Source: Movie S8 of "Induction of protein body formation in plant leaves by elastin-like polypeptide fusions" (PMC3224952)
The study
The authors express green fluorescent protein (GFP), with or without an elastin-like polypeptide (ELP) tag, in tobacco-family leaves by infiltrating them with Agrobacterium. They send the proteins to different cell compartments and examine how much accumulates, where it is found and how it behaves in living cells.

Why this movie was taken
It is part of the tests of the actin-myosin system. Nicotiana benthamiana leaves were co-infiltrated with pPGEK, a GFP-ELP fusion carrying a secretory signal peptide and a KDEL endoplasmic reticulum retention signal, and with the tail of myosin XI-K, a dominant-negative form of this motor protein. The leaf was filmed 3 days later by confocal microscopy. Green is the GFP-ELP fusion; the myosin tail is not shown in a separate colour. Single panel, 50 frames over 3 min 34 s (about 4.4 s apart), no clock printed. Scale bar 5 µm. Whether the p19 silencing suppressor was also added is not stated for this movie.

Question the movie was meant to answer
How is the GFP-ELP fusion distributed in cells expressing the myosin XI-K tail, and what, if any, movement do the labelled structures show over time?

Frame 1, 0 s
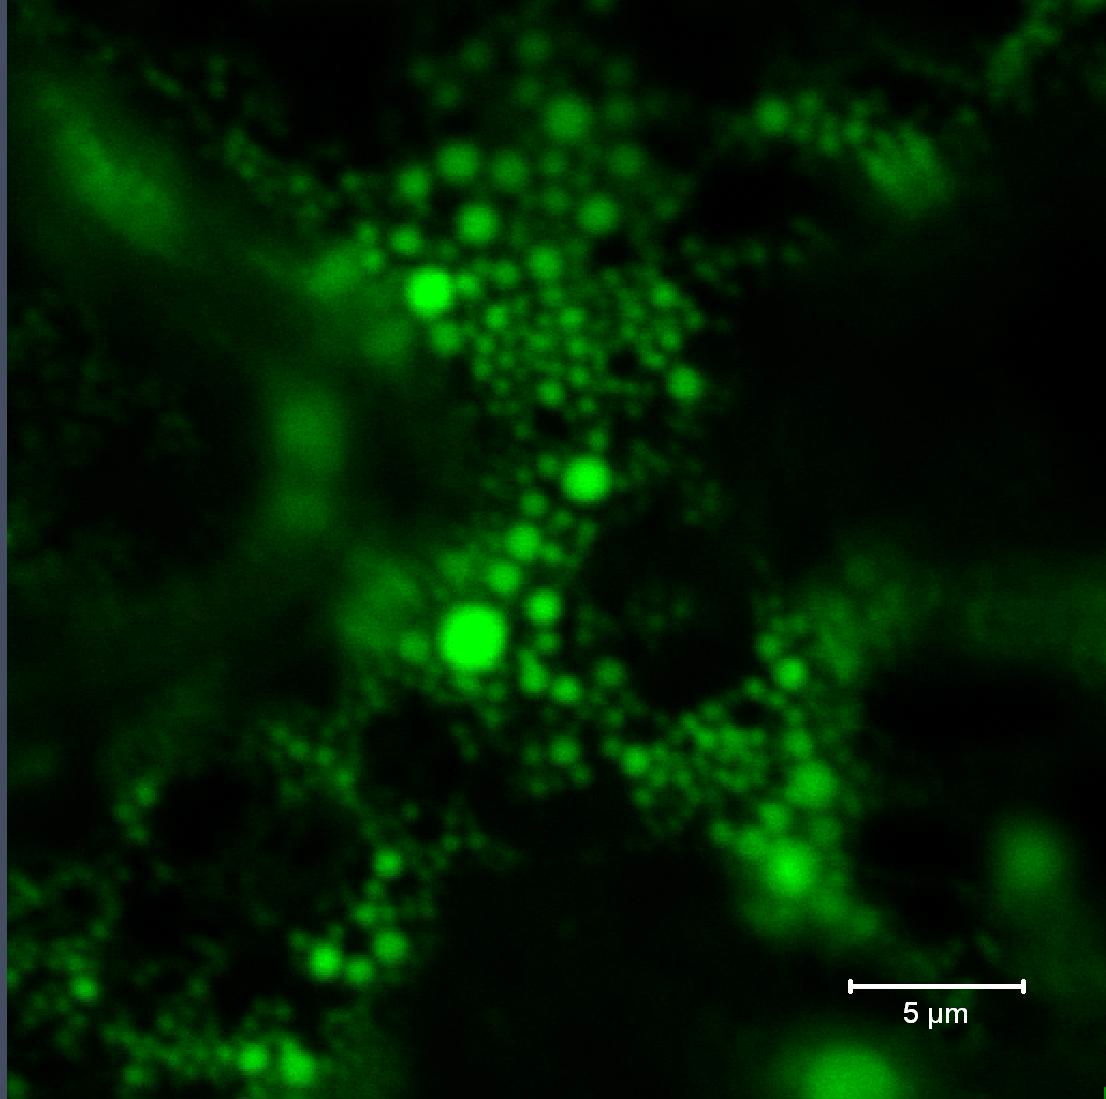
The cells are *N. benthamiana* leaf cells, in which a large vacuole normally presses the cytoplasm into a thin layer and a few strands. The endoplasmic reticulum (ER) runs through this cytoplasm, and the signal peptide sends GFP-ELP into its lumen. KDEL receptors return escaped protein from the Golgi, so the fusion builds up. ELP tends to self-associate, and in other work such fusions condense into protein bodies that an ER membrane encloses (PMC4876836). Class XI myosins walking on actin normally drive much of the movement of ER and organelles. The XI-K tail lacks the motor domain, so it probably occupies cargo or pairs with native myosin without producing force. The test is whether the bodies still travel.

At the start, the cells have already packed much of their GFP-ELP into round bodies, from fine grains of about half a micrometre or less to one roughly 1.5-2 µm across. Their smooth, round outlines suit a condensed protein store, although GFP alone cannot show the enclosing membrane. The bodies crowd into patches and strands of cytoplasm around unlabelled spaces, probably vacuole or organelles such as plastids. Hazy patches are probably labelled material out of focus. No ER network stands out between the bright bodies, but away from them, beyond a hazy band, a much dimmer fine mesh carries some fusion; it is probably ER tubules or grains too small to resolve. If this cell makes the tail, the bodies have formed despite it or before it built up; one frame cannot reveal motion.

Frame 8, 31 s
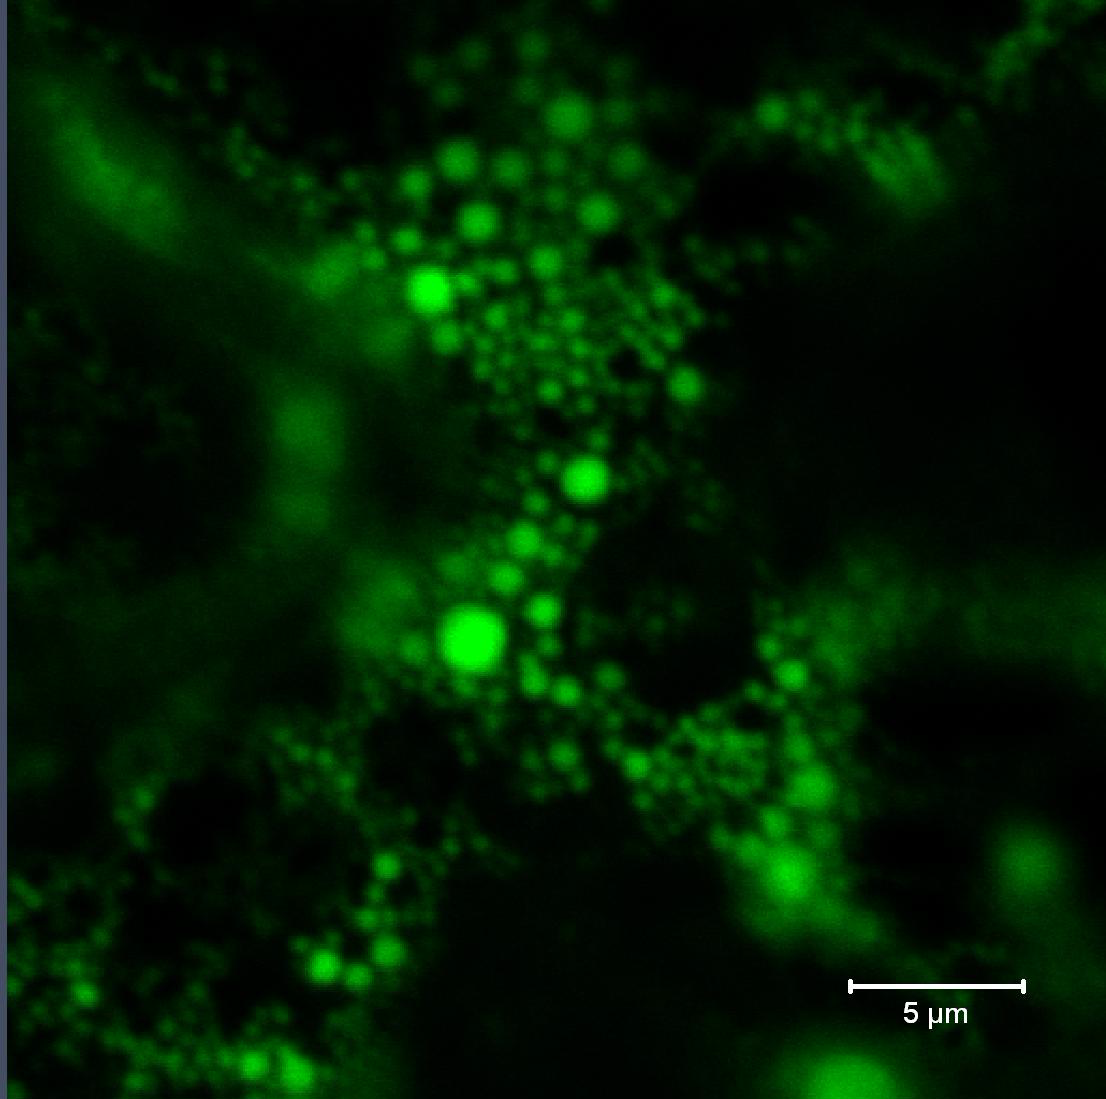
The bodies are held almost in place: no transport is visible over these 31 s. The largest body and its neighbours keep the same arrangement, and recognisable bodies shift by only about 0.2 µm or less. In normal *N. benthamiana* leaf cells, organelles average about 0.6-1.5 µm/s (PMC4591342), enough to scatter such a group within seconds. The stillness therefore fits the tail blocking motor-driven movement, though without a tail-free control this movie alone cannot exclude a cell that was already quiet.

The bodies also barely wander. Free spheres this small in a watery fluid would drift several micrometres by diffusion, so crowded cytoplasm, or attachment to ER or cytoskeleton, probably restrains them. Bodies in the lower cytoplasm move apart from the uppermost ones by nearly 0.2 µm, in a smooth gradient across the field, which suggests the tissue settling or stretching rather than individual runs. The finest grains jiggle, but cannot be followed reliably one by one. No clear fusion or growth occurs among the larger bodies.

The dim fine mesh is the least still part of the field: its brightest knot stays put, while the faint branches around it change shape from one frame to the next. If these are ER tubules, they still flex and remodel locally where the bodies are parked; thermal motion could be enough, and nothing there visibly travels.

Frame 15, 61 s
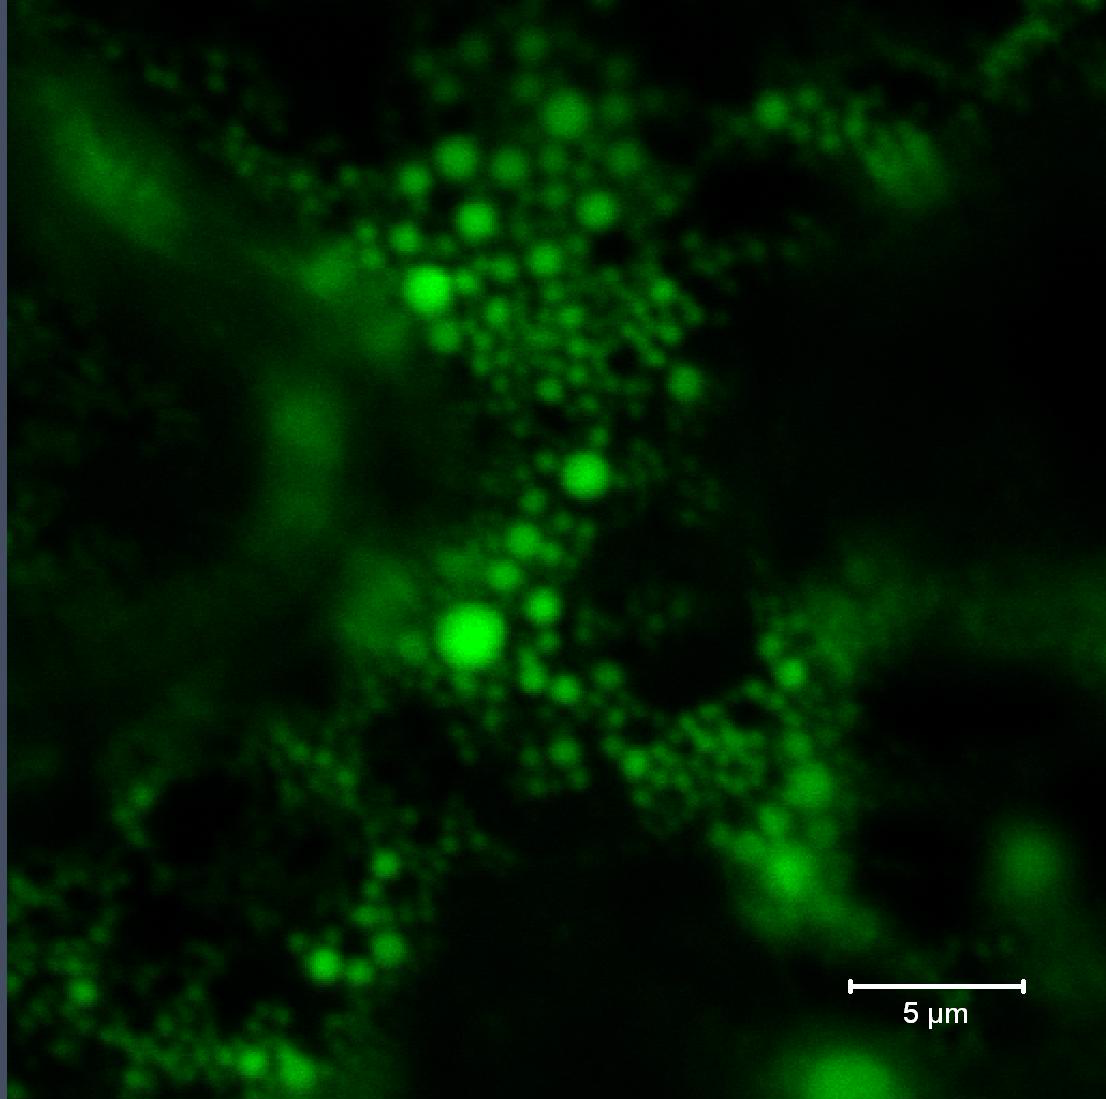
The protein bodies remain parked through a full minute, with no directed run by any that can be followed. Nearly all the larger ones shift together by about 0.1 µm or less, so the tissue or stage is probably moving slightly and the bodies are not being carried. The lower and upper groups no longer move apart, so the earlier relative movement was a brief settling and not a continuing flow.

In the dense patch, small grains change places slightly but stay within it, probably through thermal jostling in crowded cytoplasm. This suggests local freedom without sustained transport, as expected if the XI-K tail limits motor pulling, though a quiet cell remains possible.

Closely packed larger bodies still stay separate and keep their sizes. ER membrane around each one probably prevents merging: in other work an ER membrane marker outlines each ELP body, while the GFP-ELP inside is highly mobile (PMC4876836), so a stiff, gel-like core is a less likely reason.

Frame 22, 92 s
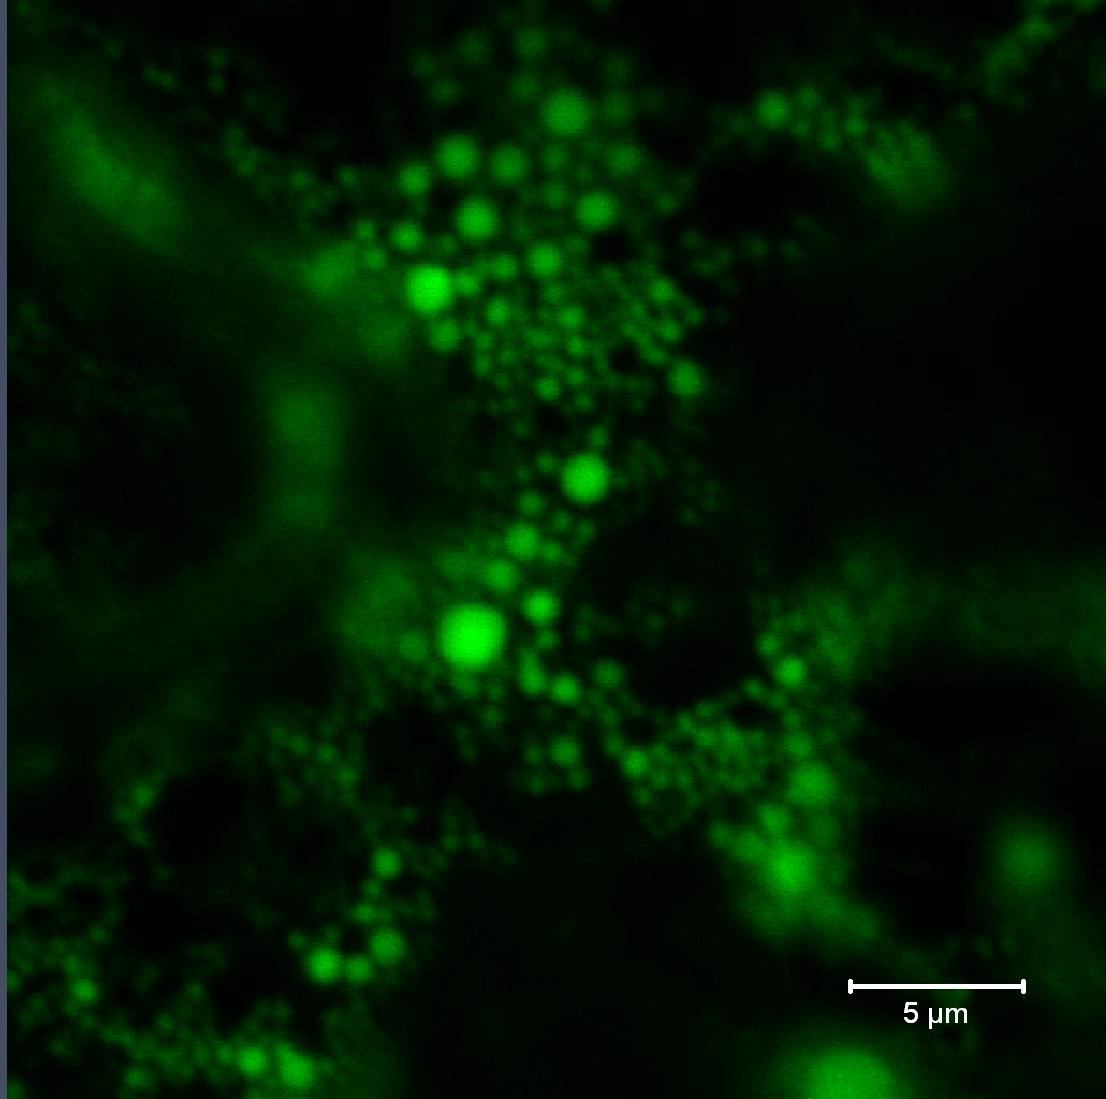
The protein bodies stay parked for another 31 s, and the small movements that remain look local. The body at the edge of the dense patch shifts toward the patch by roughly 0.1 µm, while the larger one below it moves about 0.1 µm the other way and the largest body stays put. Because neighbours move differently, drift of the tissue or stage cannot explain these shifts. The cytoplasm or ER around each body probably gives slightly, pushed by thermal motion or weak residual forces. The larger body is in fact returning most of a similar shift it made in the previous half minute, so it rocks about a place and does not travel. The net displacement averages only about 3 nm/s, hundreds of times slower than typical myosin XI transport.

In other work on *N. benthamiana*, the XI-K tail also slows Golgi stacks, mitochondria, peroxisomes and even inert particles carried by streaming (PMC4591342), so a broad loss of motor-driven movement is plausible here. The long quiet makes a brief natural pause less likely, but not a persistently inactive cell.

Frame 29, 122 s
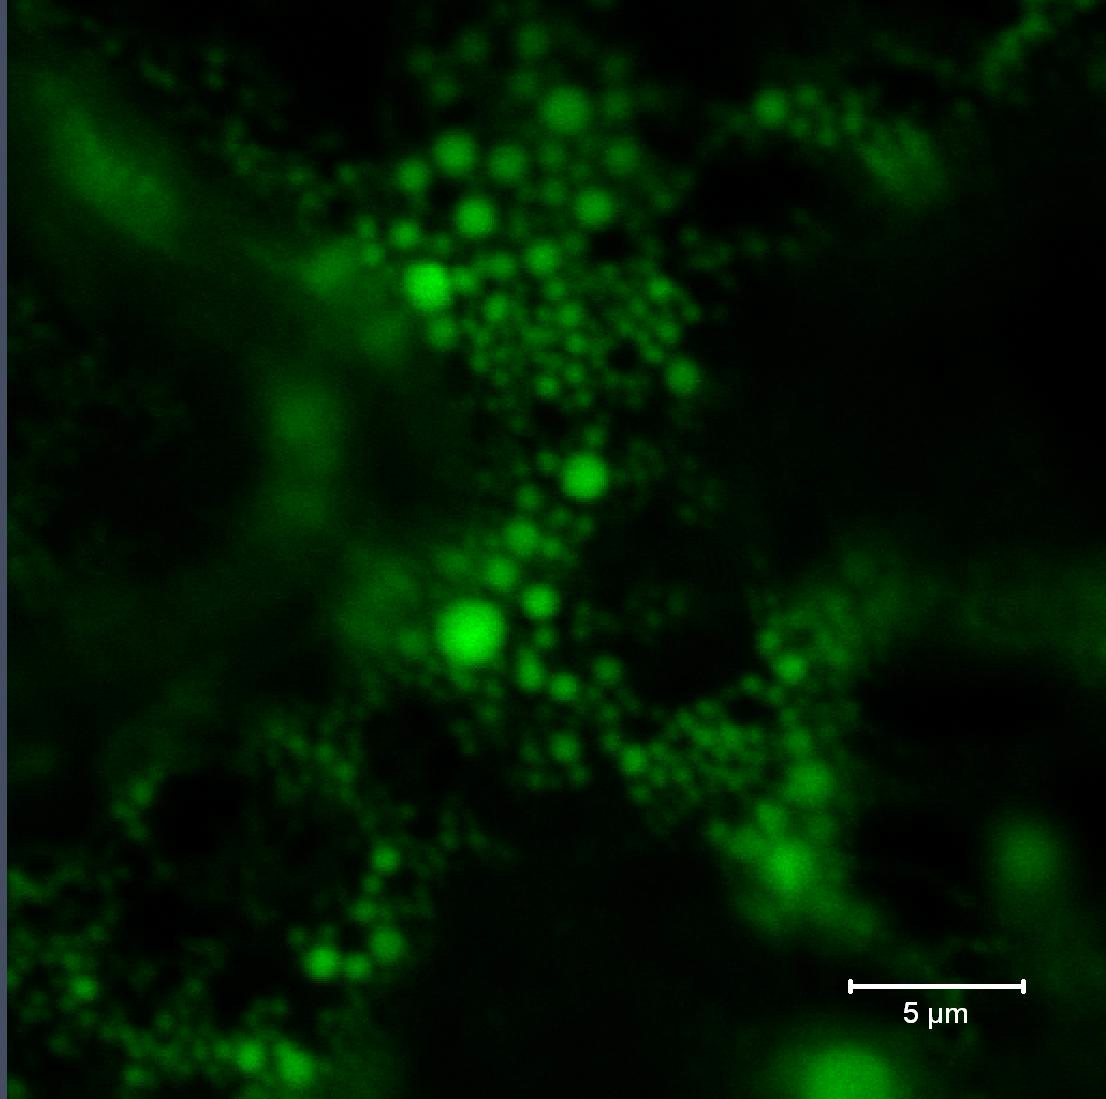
The protein bodies and the cytoplasm holding them stay still through a second minute. Nearly all followable bodies shift the same way by roughly 0.1 µm, including groups in separate cytoplasmic regions, so this is probably slight movement of the tissue or stage rather than transport. The bright body below the dense patch follows this shift less, a difference of under 0.1 µm that fits slight local give.

The body-filled cytoplasm also keeps its layout: the patches and the chain of bodies around the large unlabelled spaces do not noticeably thin, branch or slide. The exceptions are small and faint. The dim mesh still changes its fine branches in place, and a smooth labelled strand near the edge of the field, beyond the upper clusters, is slowly changing outline; a slight change of focus could contribute. In normal leaf cells, actin and myosin XI continually remodel strands and stream their contents. The loss of force probably therefore reaches beyond the bodies, because passing flow would sweep even passive particles along. That fits the XI-K tail hindering bulk movement, but does not show whether myosin normally pulls these bodies directly or they ride on streaming ER and cytoplasm.

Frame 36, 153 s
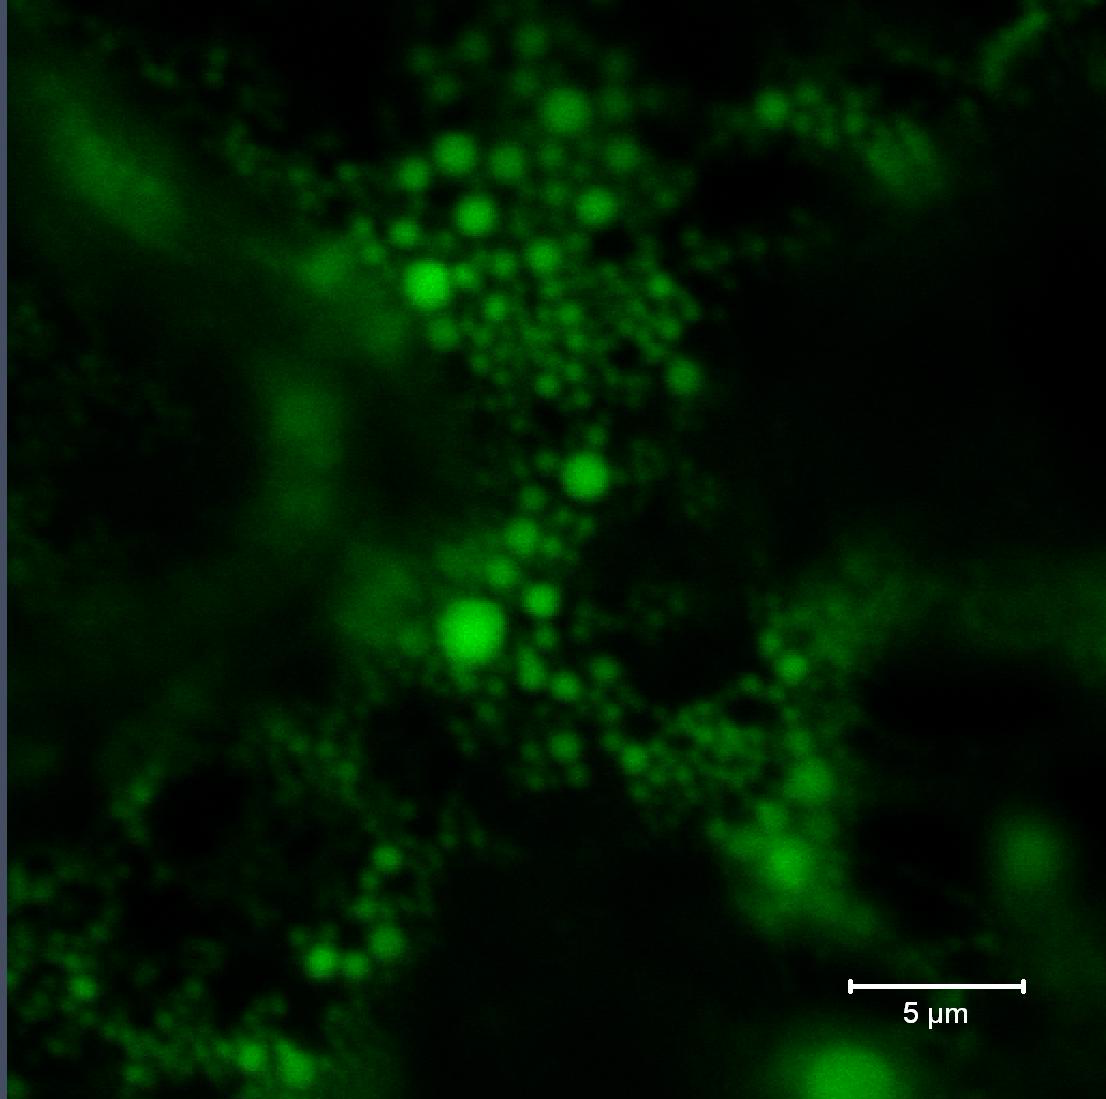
The protein bodies stay parked, and none that can be followed makes even a brief run and return that the sampling of several seconds would catch. Organelles driven by myosin XI in normal leaf cells often alternate pauses with sudden runs. Two and a half minutes without a run, in every patch of followable bodies, therefore fits broad loss of motor force better than many bodies pausing at once, though a persistently quiet cell is still possible. Over these last 31 s the larger bodies shift by only about 0.05 µm, rarely more than 0.1 µm, and the small grains only jostle inside the dense patch. The smooth strand near the edge of the field has drawn into a straighter, slimmer bar since the start, a slow local reshaping or a slight change of focus, with no body carried along it.

The GFP-ELP stores also keep their sizes, with no visible merging or budding. Their signal has been fading steadily since the start, by different amounts in different patches, probably through bleaching by the imaging light plus slight focus change, so it does not report loss of the stores. Nor does stable size mean the protein inside is fixed: in other work photoconverted GFP-ELP spreads between neighbouring bodies within minutes, probably through ER connections (PMC4876836). The XI-K tail would be expected to stop transport of the bodies without necessarily stopping that diffusion.

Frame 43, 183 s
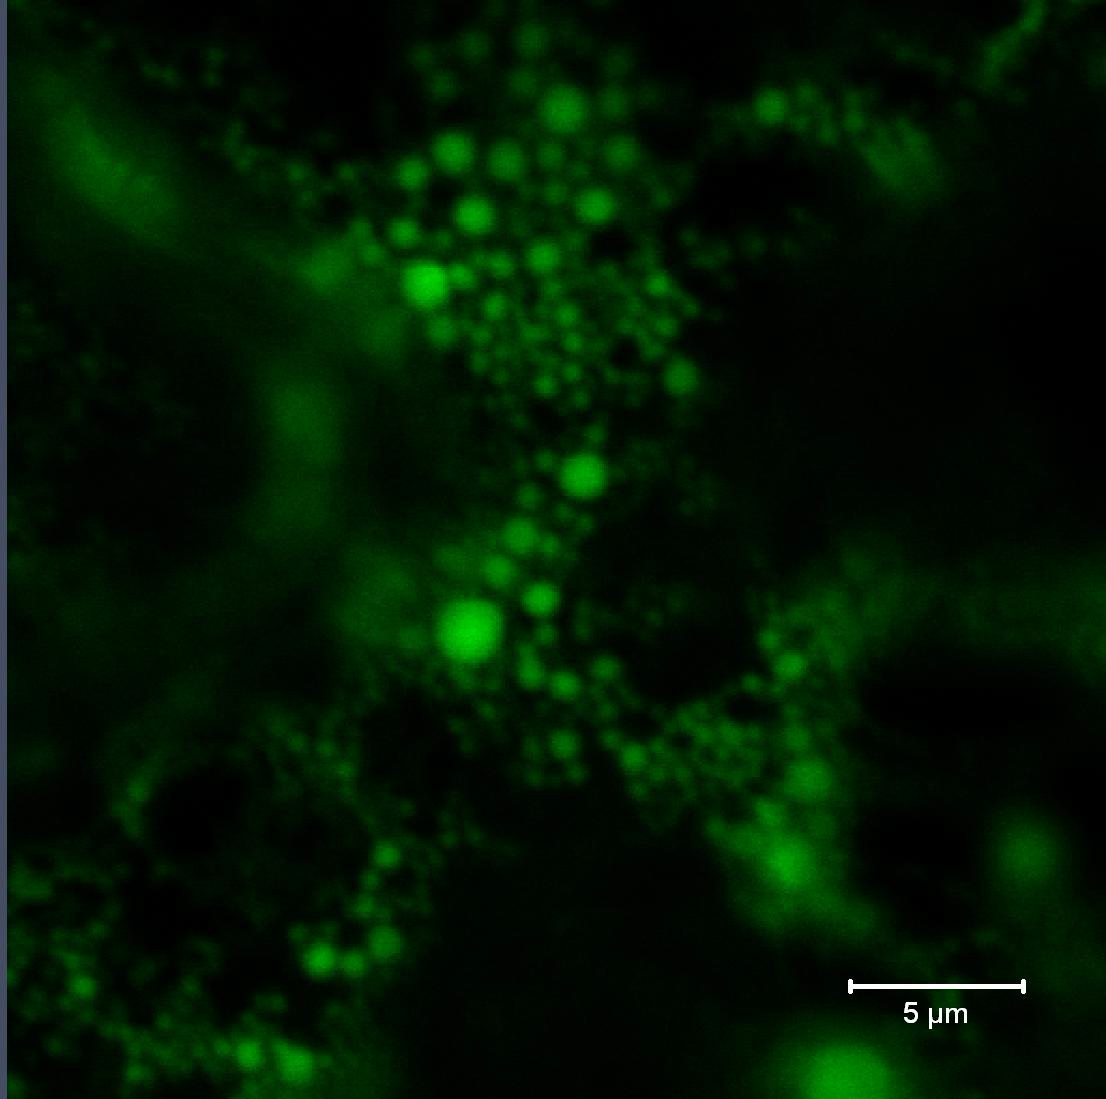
The protein bodies stay parked past three minutes, and they seem to be confined rather than just drifting slowly. A freely diffusing body would wander steadily further from its neighbours the longer it was followed. Here the spacings among the larger bodies typically hold to well under 0.1 µm again, while nearly all of them shift together by about 0.06 µm, probably from tissue or stage movement. Crowded cytoplasm or attachment to ER or cytoskeleton probably holds each body in a small cage, while the fine grains in the dense patch still shuffle locally.

That shuffling needs only heat, so it does not prove the cell is energetically active. The stillness fits motor force blocked by the XI-K tail, but low ATP or cell damage would also stop transport. Cells given the same fusion without the tail, filmed in the same study, do move their bodies, so carrying GFP-ELP does not by itself stop transport; a sign of activity in this cell would still help exclude low ATP or damage.

